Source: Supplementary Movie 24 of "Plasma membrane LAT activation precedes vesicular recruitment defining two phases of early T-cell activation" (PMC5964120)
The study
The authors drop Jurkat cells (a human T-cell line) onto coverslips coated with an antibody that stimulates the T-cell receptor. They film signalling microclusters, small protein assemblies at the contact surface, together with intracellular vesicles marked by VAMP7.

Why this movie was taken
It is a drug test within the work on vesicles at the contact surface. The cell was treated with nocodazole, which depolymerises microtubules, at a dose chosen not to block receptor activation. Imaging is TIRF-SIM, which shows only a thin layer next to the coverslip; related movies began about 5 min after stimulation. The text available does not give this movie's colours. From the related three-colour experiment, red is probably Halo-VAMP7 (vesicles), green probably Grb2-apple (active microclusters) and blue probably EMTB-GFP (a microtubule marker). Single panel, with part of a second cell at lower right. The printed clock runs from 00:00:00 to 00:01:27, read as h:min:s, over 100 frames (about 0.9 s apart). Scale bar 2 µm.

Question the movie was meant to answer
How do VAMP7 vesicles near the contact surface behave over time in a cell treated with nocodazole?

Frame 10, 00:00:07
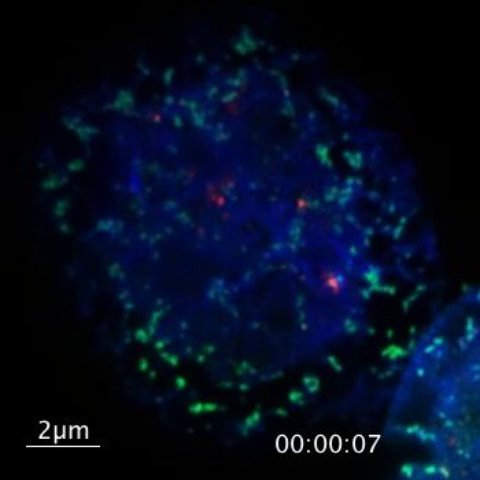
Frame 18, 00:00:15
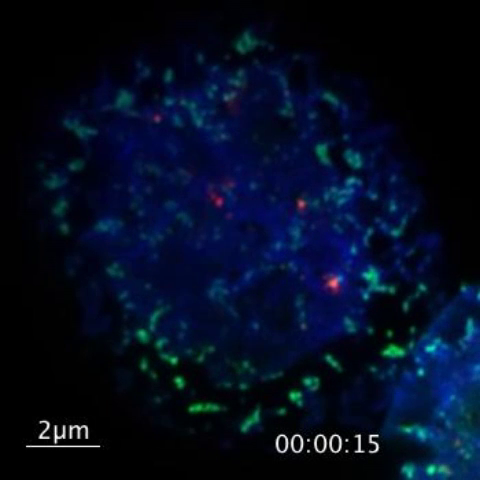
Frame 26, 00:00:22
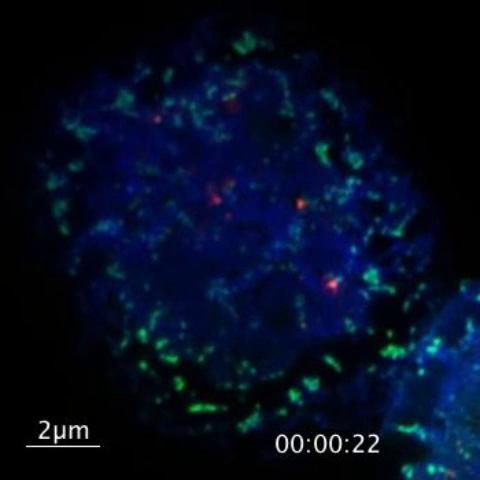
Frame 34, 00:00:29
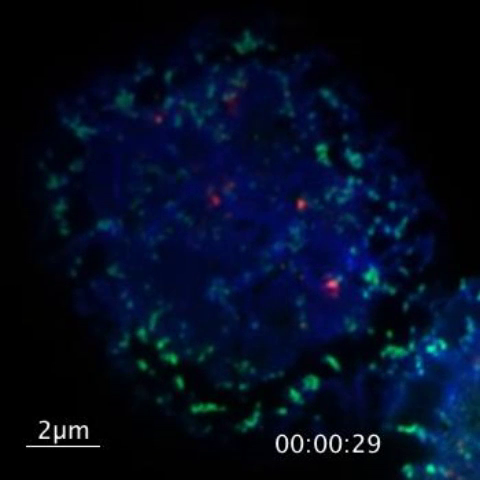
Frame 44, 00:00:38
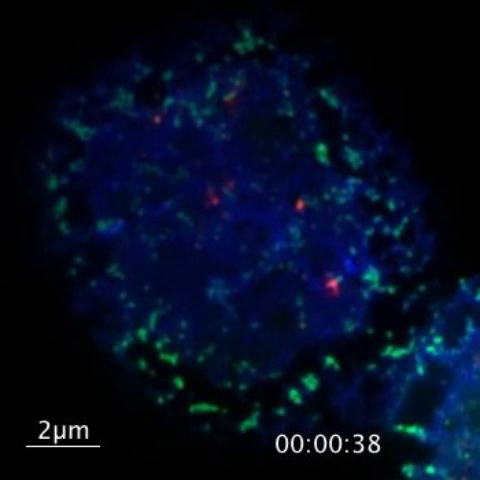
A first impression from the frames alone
VAMP7 gathers and stays on one Grb2 assembly although no vesicle is seen travelling to it. Seen: this site changes from mainly Grb2 with a faint VAMP7 cloud beside it to a clearly mixed Grb2/VAMP7 assembly. The notes measured about a fourfold VAMP7 rise that levels off near 00:00:58, while Grb2 there does not grow. No lateral approach is visible. Known: in untreated cells vesicles slow at microclusters. Inference: capture from above or from the adjoining cloud may still work without long microtubule tracks, so delivery and capture could be separable steps. Chance settling of a cloud under the assembly is an equal alternative.

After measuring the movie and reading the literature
Vesicle marker brightens on one signalling patch
In one drug-treated T cell a vesicle marker slowly brightened on one signalling patch it already touched, but it brightened just as much at a nearby spot without a patch, so capture by the patch is not shown.

First, the limits. This is one site, in one cell, in the only nocodazole movie. Repetition and depth cannot be tested, and the test that capture most needs came out against it.

The change itself is real. On one elongated Grb2 cluster, crosstalk-corrected VAMP7 signal rose about threefold and levelled off near 55 s. Grb2 fell by 29%, much as at other clusters. At 21 comparison clusters without VAMP7, red hardly changed, and drift was about a pixel.

Two details alter its meaning. VAMP7 was already on the cluster at the start, as a second peak about 0.25 µm from the cloud, and the two peaks exchange dominance in place. Neighbourhood red rose about 43%, while cloud loss covers about a third of the gain. Some material may have come closer to the coverslip; that is inferred. A shift of about 0.17 µm towards the cluster is also measured.

Would VAMP7 rise as much without Grb2? In one clear case, yes: about 2 µm away a new lobe grew by 24 units, against 23 at the cluster, while green stayed at the cell's ordinary level. Two other large gains on weak Grb2 are at least partly creeping bodies.

Frequencies are mixed. With Grb2 measured before the gain, 3 of 8 gain sites lie on bright Grb2 against 18.5% of the area (p = 0.17), and 4 of 5 fall sites do too. Using whole-movie Grb2, 4 or 5 of 8 gain sites do, nominally significant and against my reading; map-shift tests give p about 0.07. VAMP7 also overlaps Grb2 well above chance throughout, perhaps inflated by colour mixing. A preference for clusters is therefore unproven, not excluded. Gradual gains also occur in both untreated cells opened.

The source paper reports near-complete arrest and fewer VAMP7 structures for this movie, and long dwell of vesicles at microclusters in untreated cells. Fig. 5 has no nocodazole panel; Fig. 1 and Supplementary Fig. 1 show fixed treated cells only. I found no description of a slow gain. Capture of VAMP7 in nocodazole-treated Jurkat cells is known for a tether placed on mitochondria.

My reading is a nearby compartment settling or reshaping by a fraction of a micrometre, by an untested cause. Cluster-driven retention remains a weak possibility.

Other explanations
1. Cluster-dependent capture without microtubules, about 15%. For: bright Grb2 here; VAMP7 overlaps Grb2 far above shifted maps at start and end (41 vs 16; 27 vs 13), and the whole-movie enrichments above. Against: the equal off-Grb2 gain, non-significant results when Grb2 is measured first (p = 0.08-0.31 at three thresholds), falls equally on Grb2, and overlap that weakens with time. 2. Lateral transfer or fusion from the cloud, about 20%. For: cloud falls 22 to 14 and the centroid moves 0.17 µm towards the cluster. Against: this loss covers only about a third of the gain. It could be random or cluster-driven. 3. Artefact alone, under 5%: crosstalk constant, other clusters flat, Grb2 falls. The drop in blue at the site (84 to 61) may be codec colour mixing and is not interpreted; compressed 8-bit colour makes fold changes approximate.

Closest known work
PMC5964120 (opened, source, nearest): same movie; reports arrest under nocodazole and, untreated, trapping and longer dwell at microclusters. Left as new: only one slow local gain in that arrested cell. PMC7870797 (opened, authors' review): decreased speed and increased contact at microclusters, with docking, fusion or kiss-and-run proposed; no nocodazole case in passages returned. PMC7916135 (opened): in nocodazole-treated Jurkat cells GMAP210 placed on mitochondria displaces VAMP7 to them; tethering without microtubules, but not at microclusters. PMC6599081 (abstract only): GMAP210 captures VAMP7-decorated vesicles. Purbhoo et al. 2010 not found in the open collection, not read.

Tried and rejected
Tests the claim needs: (a) repetition in more nocodazole cells: cannot be run, 1 movie; (b) depth: cannot be run; (c) no equal gain off Grb2: came out AGAINST capture; (d) gain frequency above chance: mixed, see best_explanation; (e) cloud loss equals cluster gain: fails, about a third. Rejected: bleed-through, drift, Grb2 growth. Pixel correlation of gain with Grb2 near red objects was -0.19, not used because pixels are not independent. Red-pixel persistence 0.51 treated, 0.01 and 0.33 untreated, agrees with arrest but is one cell each with different masks and markers.

